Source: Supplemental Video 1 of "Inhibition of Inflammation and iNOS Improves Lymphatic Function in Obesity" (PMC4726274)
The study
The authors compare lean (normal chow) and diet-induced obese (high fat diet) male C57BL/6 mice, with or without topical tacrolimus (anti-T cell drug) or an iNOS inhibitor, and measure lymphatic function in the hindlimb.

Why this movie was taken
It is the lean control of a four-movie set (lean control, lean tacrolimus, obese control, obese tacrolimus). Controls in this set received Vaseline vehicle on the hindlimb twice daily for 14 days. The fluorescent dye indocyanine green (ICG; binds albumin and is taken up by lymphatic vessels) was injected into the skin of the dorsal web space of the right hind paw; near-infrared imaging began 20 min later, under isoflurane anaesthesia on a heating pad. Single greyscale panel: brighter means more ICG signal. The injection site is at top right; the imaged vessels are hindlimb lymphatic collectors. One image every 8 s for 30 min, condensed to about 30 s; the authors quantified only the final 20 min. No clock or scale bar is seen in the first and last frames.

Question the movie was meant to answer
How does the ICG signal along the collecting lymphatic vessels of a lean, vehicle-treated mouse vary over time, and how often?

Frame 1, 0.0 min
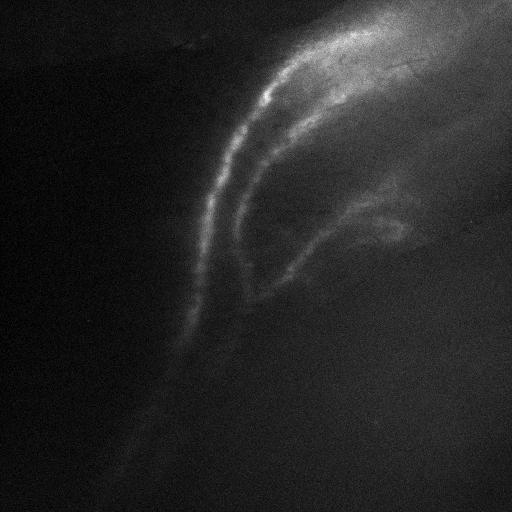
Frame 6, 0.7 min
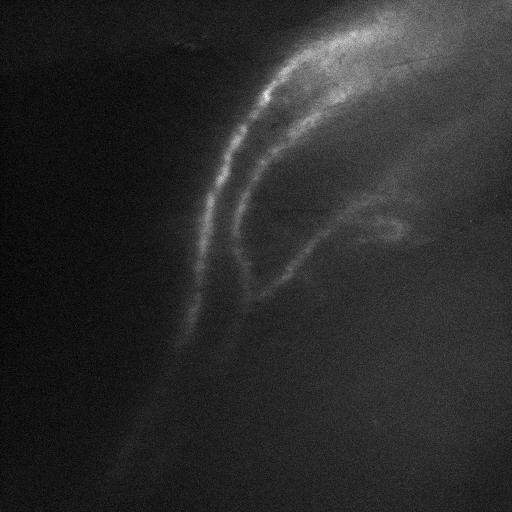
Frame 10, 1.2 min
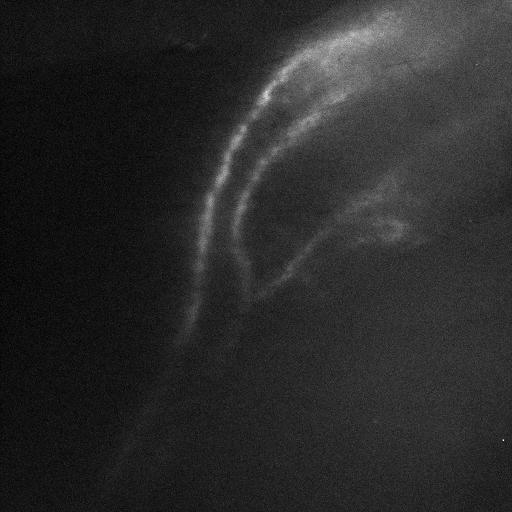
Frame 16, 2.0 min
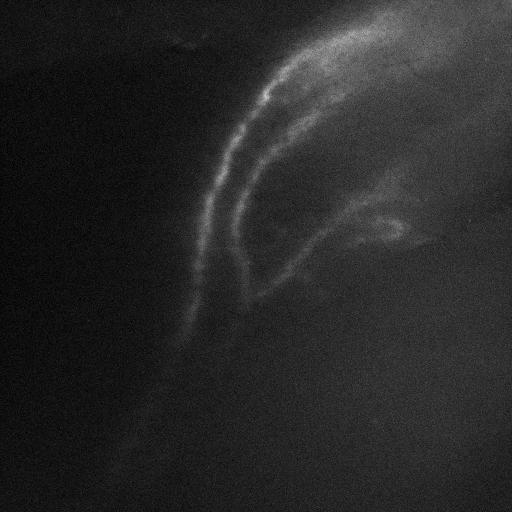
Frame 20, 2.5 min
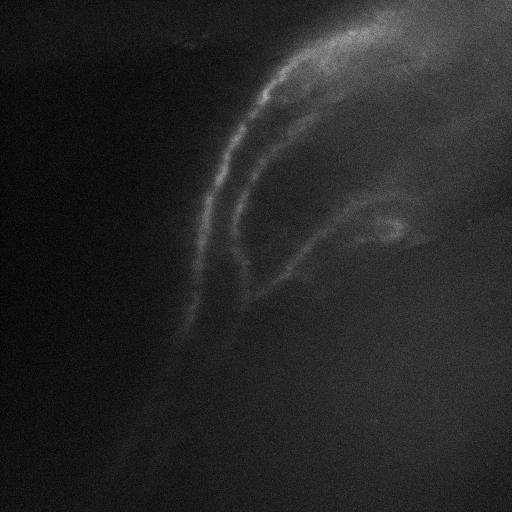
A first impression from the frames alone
The outer collector shows no visible pumping until the inner collector's dye runs out, then its strokes deepen. Seen: the inner curve empties and refills about every 40 s up to about 5.5 min, while the neighbouring outer vessel stays loaded with no visible emptying. The outer vessel's first visible emptying comes at 5.7-5.9 min. The next two are deeper: about a third of the dye is lost, then over 40%, then about 70% at 8.5 min. Established: stretch, flow-induced nitric oxide and preload set lymphatic pumping, and high flow can suppress contraction so that a vessel acts as a conduit. Inference: the outer vessel may have switched from conduit to pump as paw load fell after injection, or load may have shifted between parallel collectors. Coincidence is possible because only one transition was recorded, and 8 s sampling can exaggerate or hide stroke depth. If real, load rather than health sets when a lean collector pumps visibly.

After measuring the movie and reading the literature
A dye-filled lymph vessel starts pumping late
In one anaesthetised lean mouse, a leg lymph vessel full of dye showed no visible strokes for almost six minutes while its neighbour pumped every 40 seconds, then began to pump abruptly and went on for the rest of the half hour; why it started is untested.

Cause cannot be tested here: that needs faster imaging from injection onward, diameter, flow and varied volume. What can be seen is one onset in one mouse. Two collecting lymphatics run side by side. The inner one empties and refills every 40 s from the start. The outer one is full of dye yet shows no stroke for 5.7 min, then empties at frames 44-45 and makes 17 strokes, about one every 1.5 min, until the end. Before onset the largest dip is 7.5%, and real strokes pasted into that period at half depth are found 98% of the time, at quarter depth only 58%. The silence is 2.7 times the longest later gap. All 17 strokes brighten the segment upstream, so the change is local. Strokes deepen overall, but not one after another.

The link to the inner vessel is the weak part. Through most of its washout, to frame 42, the inner vessel kept its interval and depth, so it ran out of dye without slowing. Dye supply is not lymph load. After the outer onset, though, the inner vessel offers one marginal stroke and then no dye, so a later hand-over cannot be excluded.

Five other movies were measured. In the obese control (Video 3) the outer vessel fills smoothly, is silent for 21 min and then makes deep strokes while its neighbour gains dye; but its neighbours are quiet early too. The obese tacrolimus movie is a partial case. Videos 2, 5 and 6, all lean, fluctuate from the first minutes. Late onset thus recurs clearly in 1 of 5, in 0 of 3 lean, and the pairing with washout in 0 of 5. Some vessels are quiet when brightest, which would suit suppression by flow or overfilling; others stroke more deeply as they brighten, and one is quiet when dim.

The paper leaves out the first 10 min because positioning was thought to raise contraction; this vessel does the reverse. Fig. 4e shows an obese plateau then drops, without comment.

The nearest study, of parallel rat-tail collectors, finds functional differences but most pumping early. Flow inhibits isolated rat collectors, though the same group could not show it in mouse vessels, and pressure speeds mouse popliteal vessels. The safest reading is separate activity of neighbouring collectors, one starting late for an unknown reason. A conduit-to-pump switch remains possible at about one in seven.

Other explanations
1. Conduit-to-pump switch as paw load falls (about 18%). For: imposed flow reduces amplitude and frequency in isolated rat collectors (PMC12148206); in Video 3 the outer vessel fills smoothly for about 100 frames without strokes and its signal fell (46.5 to 41) before the first stroke; in Video 4 the outer vessel is quiet at its brightest plateau and a lower vessel stops stroking as it brightens. Against: Video 4's outer vessel is also quiet when dim (frames 110-170); Video 2 strokes deepen as a vessel brightens; pressure raises frequency about tenfold in mouse popliteal vessels; the same authors could not show flow inhibition in mouse vessels. Brightness is dye, not volume.
2. Load shifted from inner to outer vessel (about 10%). For: timing in this one movie. Against: inner rate and depth unchanged to frame 42; 0 of 5 repeats. Not excluded after frame 47.
3. Contractions present but hidden by 8 s sampling, fast refill or shallow strokes (about 10%). Against: 17 of 17 later strokes are caught and most leave a second low frame. Strokes under a quarter of later depth, or much briefer, are not excluded.
4. Recovery from positioning, or changing isoflurane (about 6%). Against: the inner vessel pumped throughout the silence; the authors report raised contraction after positioning. Anaesthetic depth is not recorded.
5. Camera artefact, motion or saturation (about 1%): the change is local, with upstream brightening.

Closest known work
Nearest: PMC3744037 (opened, passages), rat tail, two parallel collectors by near-infrared ICG. Same: neighbouring vessels draining one site differ in pumping, with an early transient. Differs: both pump most during dye arrival and then taper. Left as new: one example of a filled vessel silent beside a pumping neighbour and then starting.
PMC12148206 (opened, passages): isolated rat mesenteric collectors; imposed flow lowers amplitude and frequency. Same mechanism as the first reader proposes; ex vivo; authors could not show it in mouse vessels.
PMC12632312 (opened, passages): mouse popliteal vessels contract about ten times more often as pressure rises; predicts the opposite sign if pressure alone acted.
PMC5935665 (opened, passages): mouse hindlimb lymphatic anatomy by ICG; the passages read report no contraction timing.
PMC6456495 (abstract only): shear inhibits rat thoracic duct contraction.
PMC5147819 (abstract only): model of coordination of separate lymphangions.

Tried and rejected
Frame duplication and saturation: none found. Early correlation of outer signal with inner strokes: weak and negative at lag 0 or -1 (about -0.3 mid, -0.45 upstream), probably because the inner vessel lies in the background band (inference). Inner pump slowing before outer onset: not seen to frame 42; slowing afterwards cannot be tested. Stroke depth set by refill interval: rejected (rho=0.07). A rule that bright vessels are quiet: counterexamples in Videos 2 and 4. Strict stroke-by-stroke deepening: rejected. My first draft leaned on the inner stroke at frame 47; it is only about 1.4 grey levels against sd 0.7, so that claim is narrowed.

